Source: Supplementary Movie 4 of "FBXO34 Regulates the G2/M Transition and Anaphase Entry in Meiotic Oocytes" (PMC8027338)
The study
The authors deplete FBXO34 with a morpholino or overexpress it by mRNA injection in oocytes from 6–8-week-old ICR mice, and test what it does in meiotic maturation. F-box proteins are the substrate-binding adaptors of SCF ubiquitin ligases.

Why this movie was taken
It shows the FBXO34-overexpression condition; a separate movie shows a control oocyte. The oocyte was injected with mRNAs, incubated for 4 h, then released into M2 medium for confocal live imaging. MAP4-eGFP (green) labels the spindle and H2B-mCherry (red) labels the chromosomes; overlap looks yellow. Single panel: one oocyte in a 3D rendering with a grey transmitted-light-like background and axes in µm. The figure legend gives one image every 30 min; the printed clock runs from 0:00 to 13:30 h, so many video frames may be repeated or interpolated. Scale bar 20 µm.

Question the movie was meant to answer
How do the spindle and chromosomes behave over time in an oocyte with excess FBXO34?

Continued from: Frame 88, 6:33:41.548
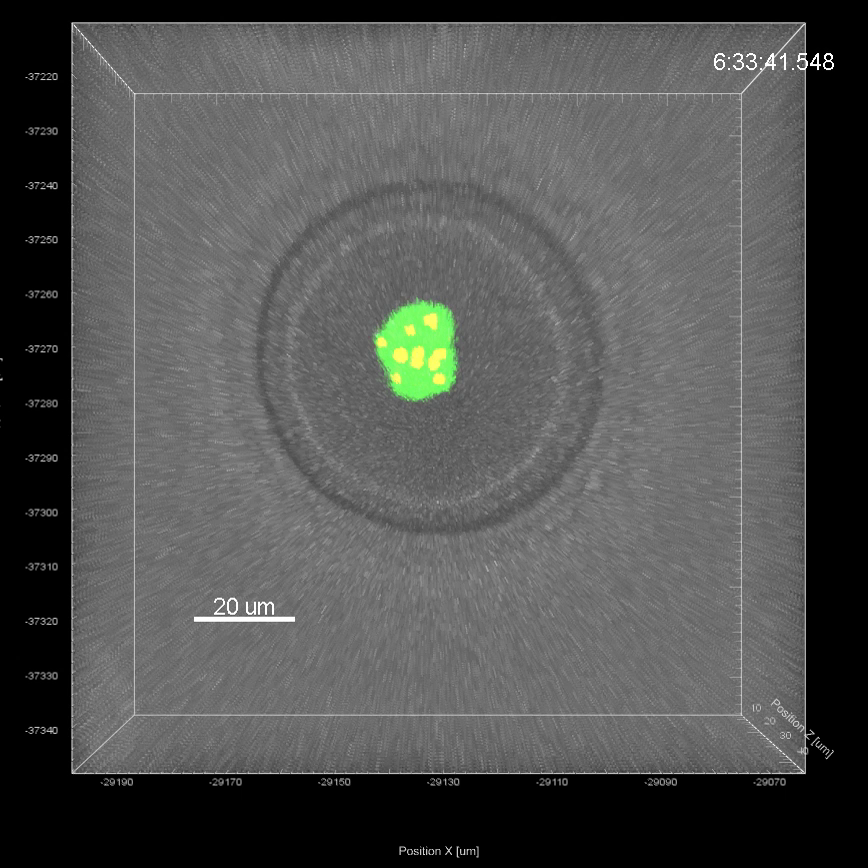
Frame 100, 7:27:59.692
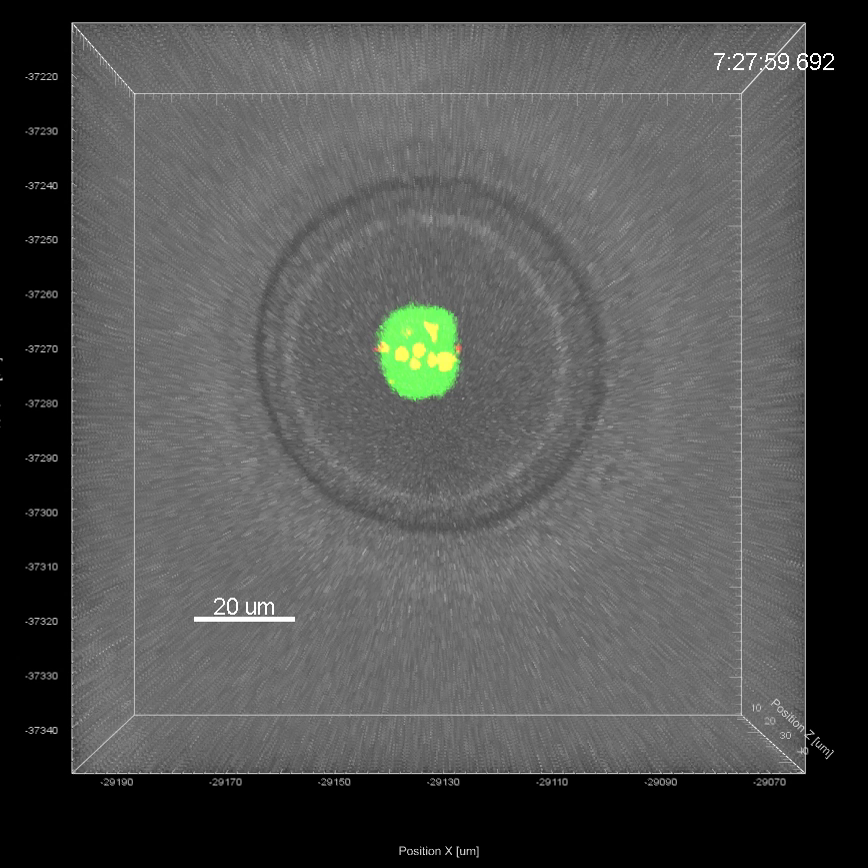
The oocyte is probably moving from prometaphase I toward metaphase I, with more of its bivalents reaching the spindle's middle. By 7:00, the row of H2B-mCherry groups spans the full 16 µm width, and chromatin at both ends of the row protrudes past the MAP4-eGFP edge. A row that lasts and gains members favours true congression over the rotation I allowed for. Of two foci near one spindle end, one is gone, perhaps into the enlarged group at the row's edge, and the other has shrunk. A faint focus and a wedge tapering toward the row remain on the opposite side. The wedge may be a bivalent under kinetochore pulling, or simply two overlapping ones.

The spindle loses its angular flank and becomes a rounded, blunt barrel about 19 µm long, suggesting more even microtubule organisation but no focused poles. It remains central.

About 5.5 hours after probable nuclear breakdown, the stragglers probably still sustain checkpoint signalling. The control oocyte is no better aligned at a similar time on its own clock, so nothing yet suggests that excess FBXO34 slows or blocks alignment.

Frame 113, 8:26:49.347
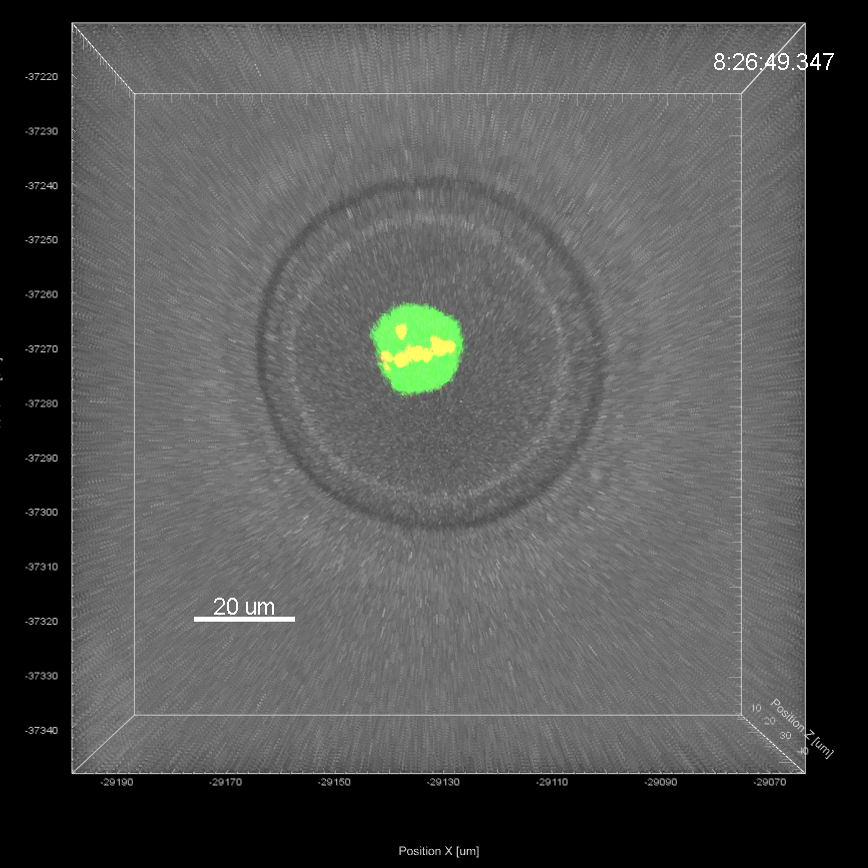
The oocyte is now close to metaphase I, with most bivalents gathered into a plate and at least one still outside it. By 7:37 the wedge is no longer separate, and chromatin spikes rise from the row; by 8:08 the H2B-mCherry groups have closed into a nearly continuous band about 15 µm long. This probably reflects kinetochores stabilising attachments and drawing bivalents to balanced positions. It supports true congression, though one end of the band remains ragged.

The lone bivalent or small cluster comes from about 7 to 5 µm from the row, so it may still be congressing. It could sustain some checkpoint signalling, but in other mouse oocytes a few misaligned chromosomes do not reliably block anaphase.

The MAP4-eGFP spindle is now about as wide as long, roughly 18 µm, with broad, unfocused ends. It stays central. About 6.5 hours after probable nuclear breakdown, excess FBXO34 has not prevented plate formation; whether anaphase follows remains open.

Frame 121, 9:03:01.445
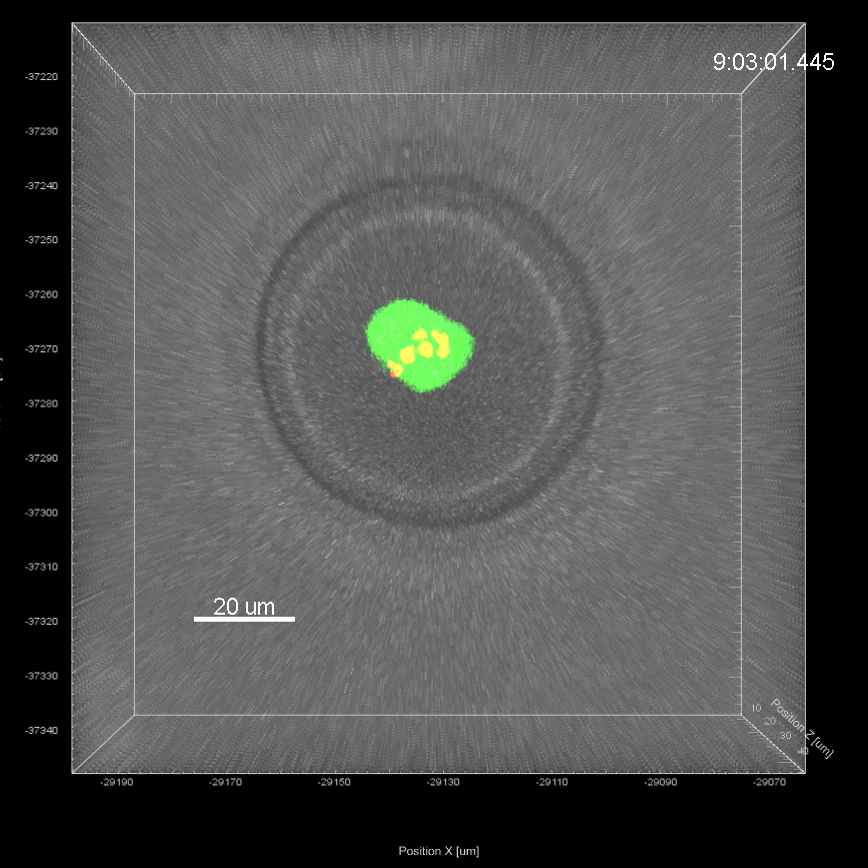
The oocyte is reorganising its spindle along a new long axis while most bivalents stay in a row. The MAP4-eGFP spindle becomes angular at 8:31, then lengthens to about 21–22 µm and narrows to about 16–17 µm by 9:03, with its long axis some 45–50° from the one it had before it rounded up. Antiparallel sliding and pole sorting may be re-establishing bipolarity, although a spindle turning or tilting in depth would look similar. Both ends remain broad.

The H2B-mCherry band opens into separate groups at 8:31, but the row does not widen: most chromatin stays within about 4–5 µm across it, as before. Instead the whole row swings by about 20° in the same sense as the spindle, and a focus at one of its ends keeps its place at the spindle's flank. This looks like a row being carried round with its bivalents spaced apart, rather than loss of alignment. The row still lies obliquely to the new axis. The lone bivalent is no longer distinct and probably joined the group whose spike points toward its former position.

The chromatin does not divide into two sets, so this is not anaphase, and the spindle remains central. About 7.5 hours after probable nuclear breakdown, nothing here yet shows that excess FBXO34 weakens attachments.

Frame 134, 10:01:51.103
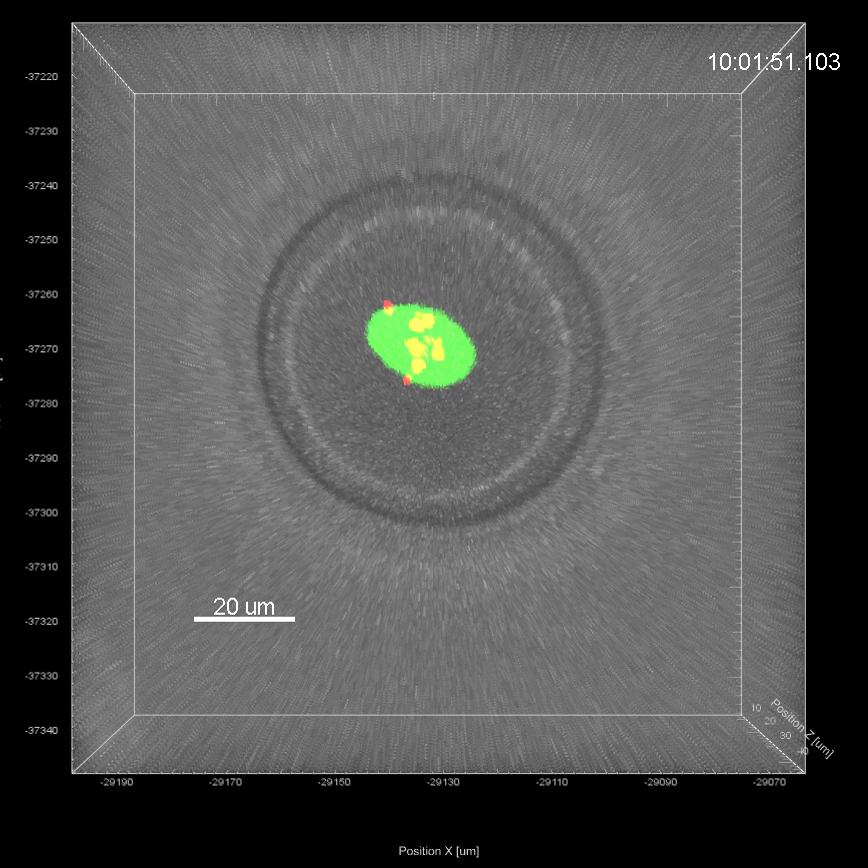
The oocyte is still in late prometaphase I, with a more clearly bipolar spindle and its bivalent row still turning to lie across it. The MAP4-eGFP spindle becomes a smooth ellipse, about 22–23 by 15 µm, and its ends round off more evenly. Continued antiparallel sliding and pole sorting probably organise the microtubules this way, though both ends remain blunt.

By 9:30 the H2B-mCherry groups form an oblique line reaching both flanks; by 10:02 most form a broken band more nearly across the spindle's middle. The spindle's outline scarcely turns in this time, so the bivalents are probably shifting within it to match the new axis. However, one focus still protrudes at a flank, and another newly appears some 9 µm from the band, near one end. It may be a bivalent that lost a stable attachment, or one previously too dim to display.

One outlier is not a separating set, so this is not anaphase. About 8.5 hours after probable nuclear breakdown, the spindle is still near the centre, whereas the control oocyte by a similar time on its clock had moved its spindle toward the cortex. Unstable attachments could be sustaining checkpoint signalling, but neither the attachments nor the cause can be read from this cell.

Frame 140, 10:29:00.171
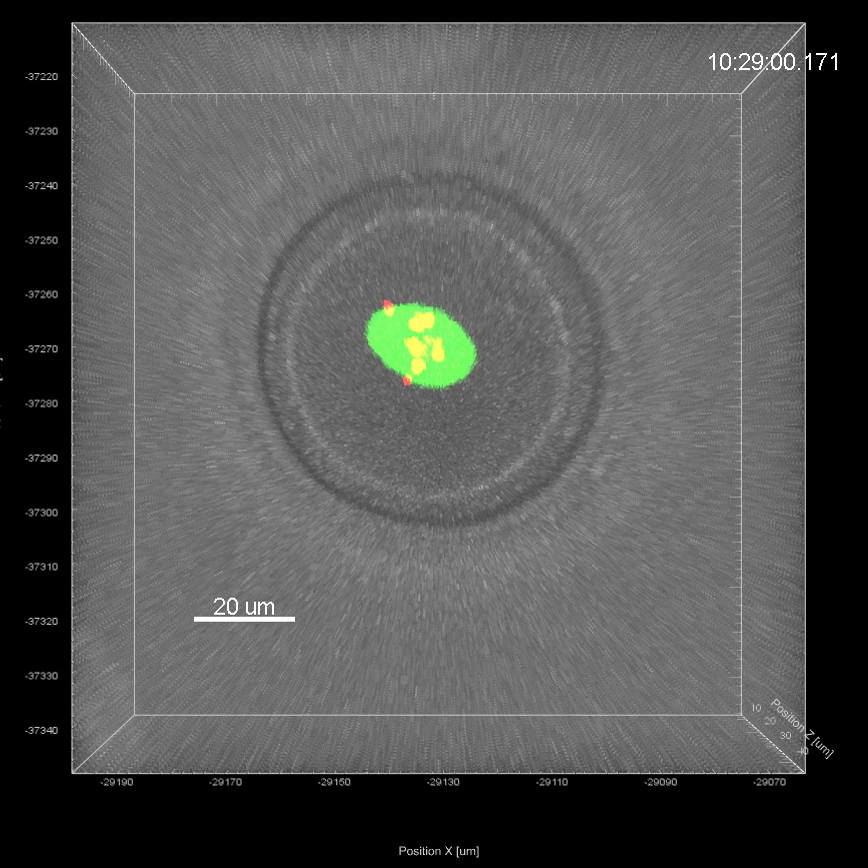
The oocyte shows no detectable change in its late prometaphase I state between 10:02 and 10:29. The MAP4-eGFP spindle and every H2B-mCherry group, including the outlier near one spindle end and the focus protruding at a flank, keep exactly the same outline. Because even a stable meiotic spindle has microtubules turning over and bivalents oscillating, such exact stillness probably means one 30-minute image is being held. It therefore cannot tell us whether the bivalents' attachments have stabilised, or whether the outlier is moving toward the band.

The last informative state remains a bipolar but blunt-ended, roughly central spindle with incomplete alignment, about eight hours after probable nuclear breakdown. This interval adds no new evidence of an assembly-checkpoint arrest, or for or against an effect of excess FBXO34.

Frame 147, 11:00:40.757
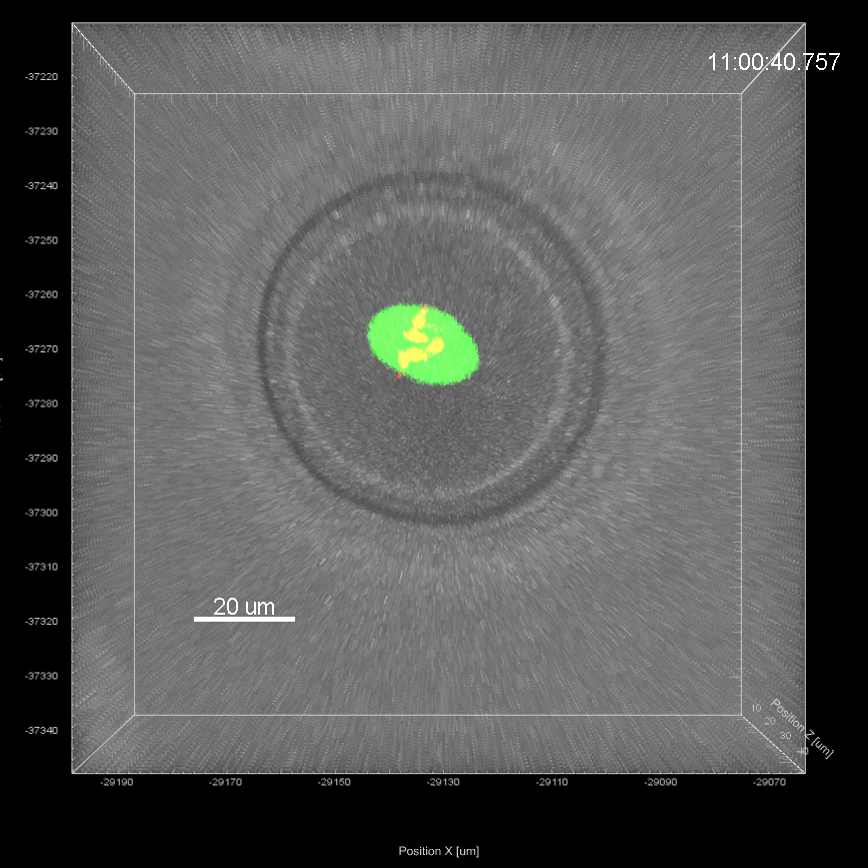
The oocyte is drawing its outlying bivalents back toward the spindle equator and comes close to metaphase I, though its chromosomes form a loose chain rather than a tight plate. At 10:33 the H2B-mCherry focus near one spindle end disappears, while another protrudes from the same flank about 9 µm nearer the equator. This could be one bivalent recaptured and carried along microtubules, although 30-minute sampling cannot confirm its identity. By 11:00 that focus has joined a zigzag chromatin chain spanning the spindle's width, and less chromatin protrudes from either flank. The chain now lies squarely across the spindle and spreads about 7 µm along its axis, the smallest spread so far. That is near the 6–7 µm of a metaphase plate in the control oocyte, but most of the control's chromatin is packed more tightly.

The MAP4-eGFP spindle stays bipolar, about 23 µm long, and narrows slightly to about 15 µm, perhaps as its microtubules align more tightly.

Some 9.5 hours after probable nuclear breakdown, many mouse oocytes have moved the spindle toward the cortex using actin, and some have begun anaphase. This one has done neither, so a delay is plausible; linking it to excess FBXO34 needs many oocytes of each kind.

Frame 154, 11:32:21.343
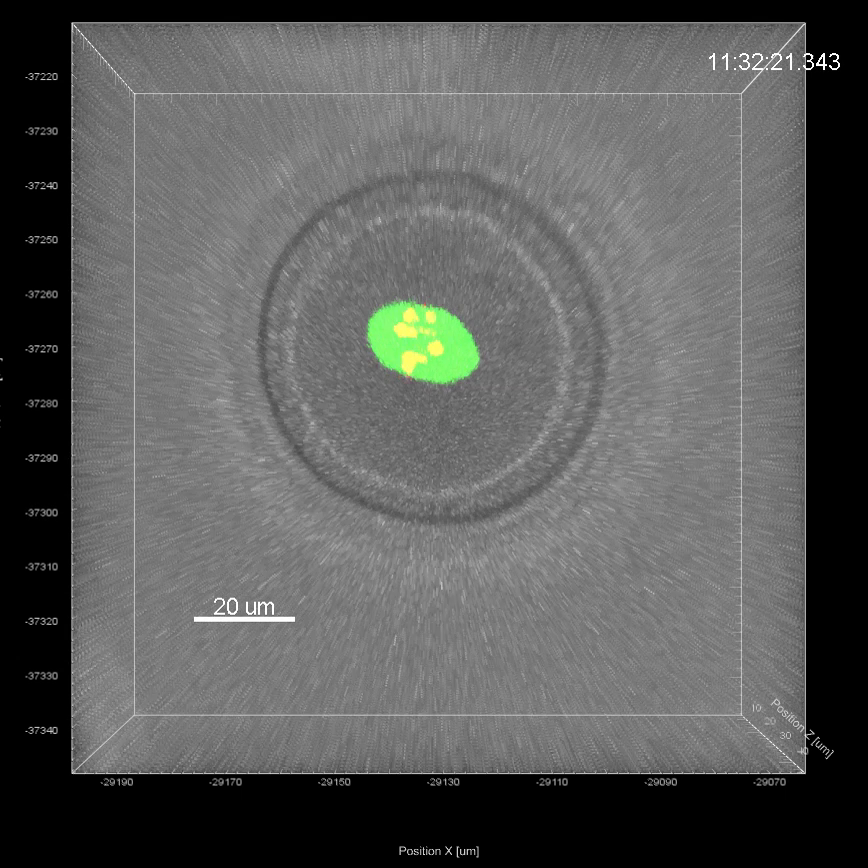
The oocyte is now losing its aligned chromosome row and remains in late prometaphase I. At the 11:32 update, the zigzag H2B-mCherry chain breaks into about five groups with a faint strip between them. Some kinetochore attachments are probably being released or remade. The MAP4-eGFP spindle keeps its length, tilt and position, so an end-over-end turn is unlikely. Rotation about its long axis could separate groups that had overlapped in view, but would not move them along the axis.

Along the axis the groups do spread, from about 7 to 9–10 µm, so at least part of the loosening is probably real, although newly displayed chromatin could add to it. This is not anaphase: the groups sit at several levels rather than in two sets moving apart. Less chromatin protrudes from the flanks.

The bipolar spindle itself looks stable, which points to chromosome attachment rather than spindle assembly as the weak step. About ten hours after probable nuclear breakdown, poorly attached bivalents could be keeping the assembly checkpoint active and APC/C restrained. How excess FBXO34 might cause this is not shown here.

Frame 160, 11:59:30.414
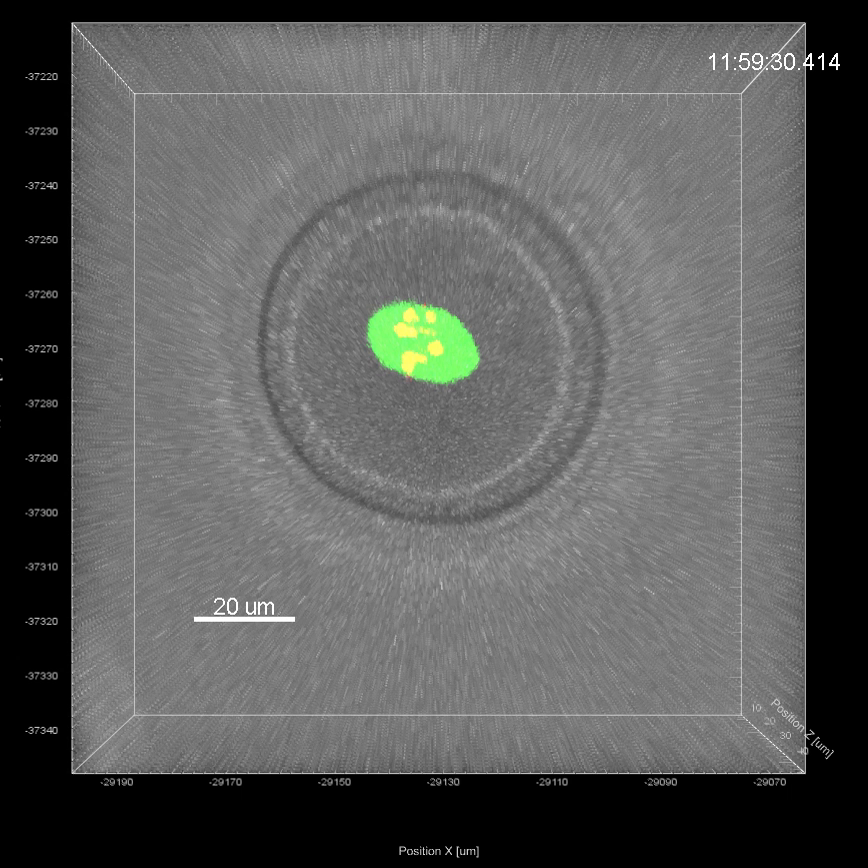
The oocyte shows no detectable change in its late prometaphase I state between 11:32 and 11:59. The MAP4-eGFP spindle keeps the same outline, tilt and roughly central position, and all the H2B-mCherry groups, including the faint strip between them, stay in place. As in the earlier still interval, this is probably one 30-minute image being held, because kinetochore attachments being released and remade would shift the bivalents at least slightly. It therefore neither supports nor weakens my suggestion that attachments are unstable, and it should not be counted as extra time observed in arrest.

The last informative state, at 11:32, remains a bipolar spindle with bivalents spread along its axis, no anaphase and no polar body, about ten hours after probable nuclear breakdown. Whether this cell is delayed or truly arrested, and whether excess FBXO34 is responsible, is still open.

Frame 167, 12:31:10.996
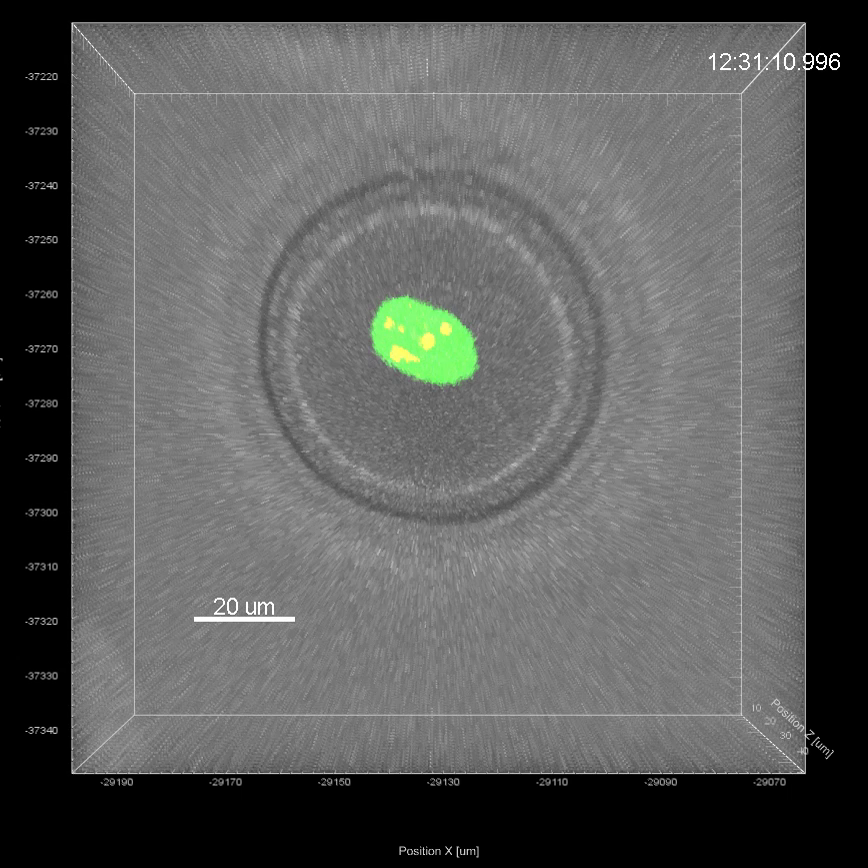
The oocyte is losing alignment further, with bivalents now scattered over a bipolar but still central spindle. At the 12:04 update, the H2B-mCherry groups shift modestly. By 12:31 they have become about five foci spread over roughly 12 µm of the spindle axis, up from 9–10 µm, with two small ones nearer one end. About a third less chromatin shows overall, probably because some lies deeper within the MAP4-eGFP mass or below threshold, so this is not chromosome loss.

Anaphase is unlikely: one focus sits at the spindle's middle, the others are staggered, and no polar body forms. Renewed scattering fits attachments that are not stably held. The spindle turns by less than 10° in this view, and a turn about its own axis would expose different bivalents without spreading them along it; a tilt in depth cannot be excluded. Its length stays about 22–23 µm while one end becomes squarer, so pole organisation may be less settled than I implied.

About eleven hours after probable nuclear breakdown, a checkpoint-dependent delay or arrest before anaphase I is increasingly plausible, but checkpoint and APC/C activity are not measured here.

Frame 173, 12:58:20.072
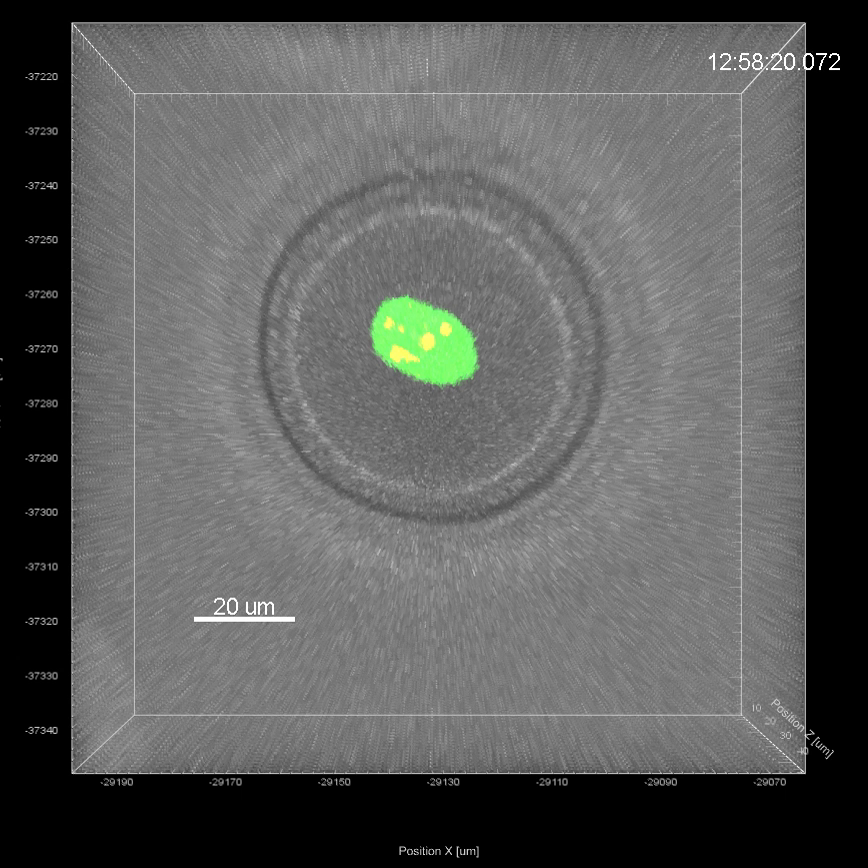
The oocyte shows no detectable change between 12:31 and 12:58, remaining in what is probably prometaphase I with its bivalents scattered. The MAP4-eGFP spindle keeps its outline, tilt and near-central position, and all five or so H2B-mCherry foci stay in place, including the two small ones nearer one end. As in the earlier still intervals, this is probably one 30-minute image being held. It therefore cannot show whether the latest scattering is being corrected or whether attachments have settled, and it adds no observed time to a possible arrest.

The last informative state, at 12:31, is a bipolar spindle without a plate, anaphase or polar body, about eleven hours after probable nuclear breakdown. That still fits a delay or checkpoint-dependent arrest, but whether excess FBXO34 is the cause depends on the control oocytes.

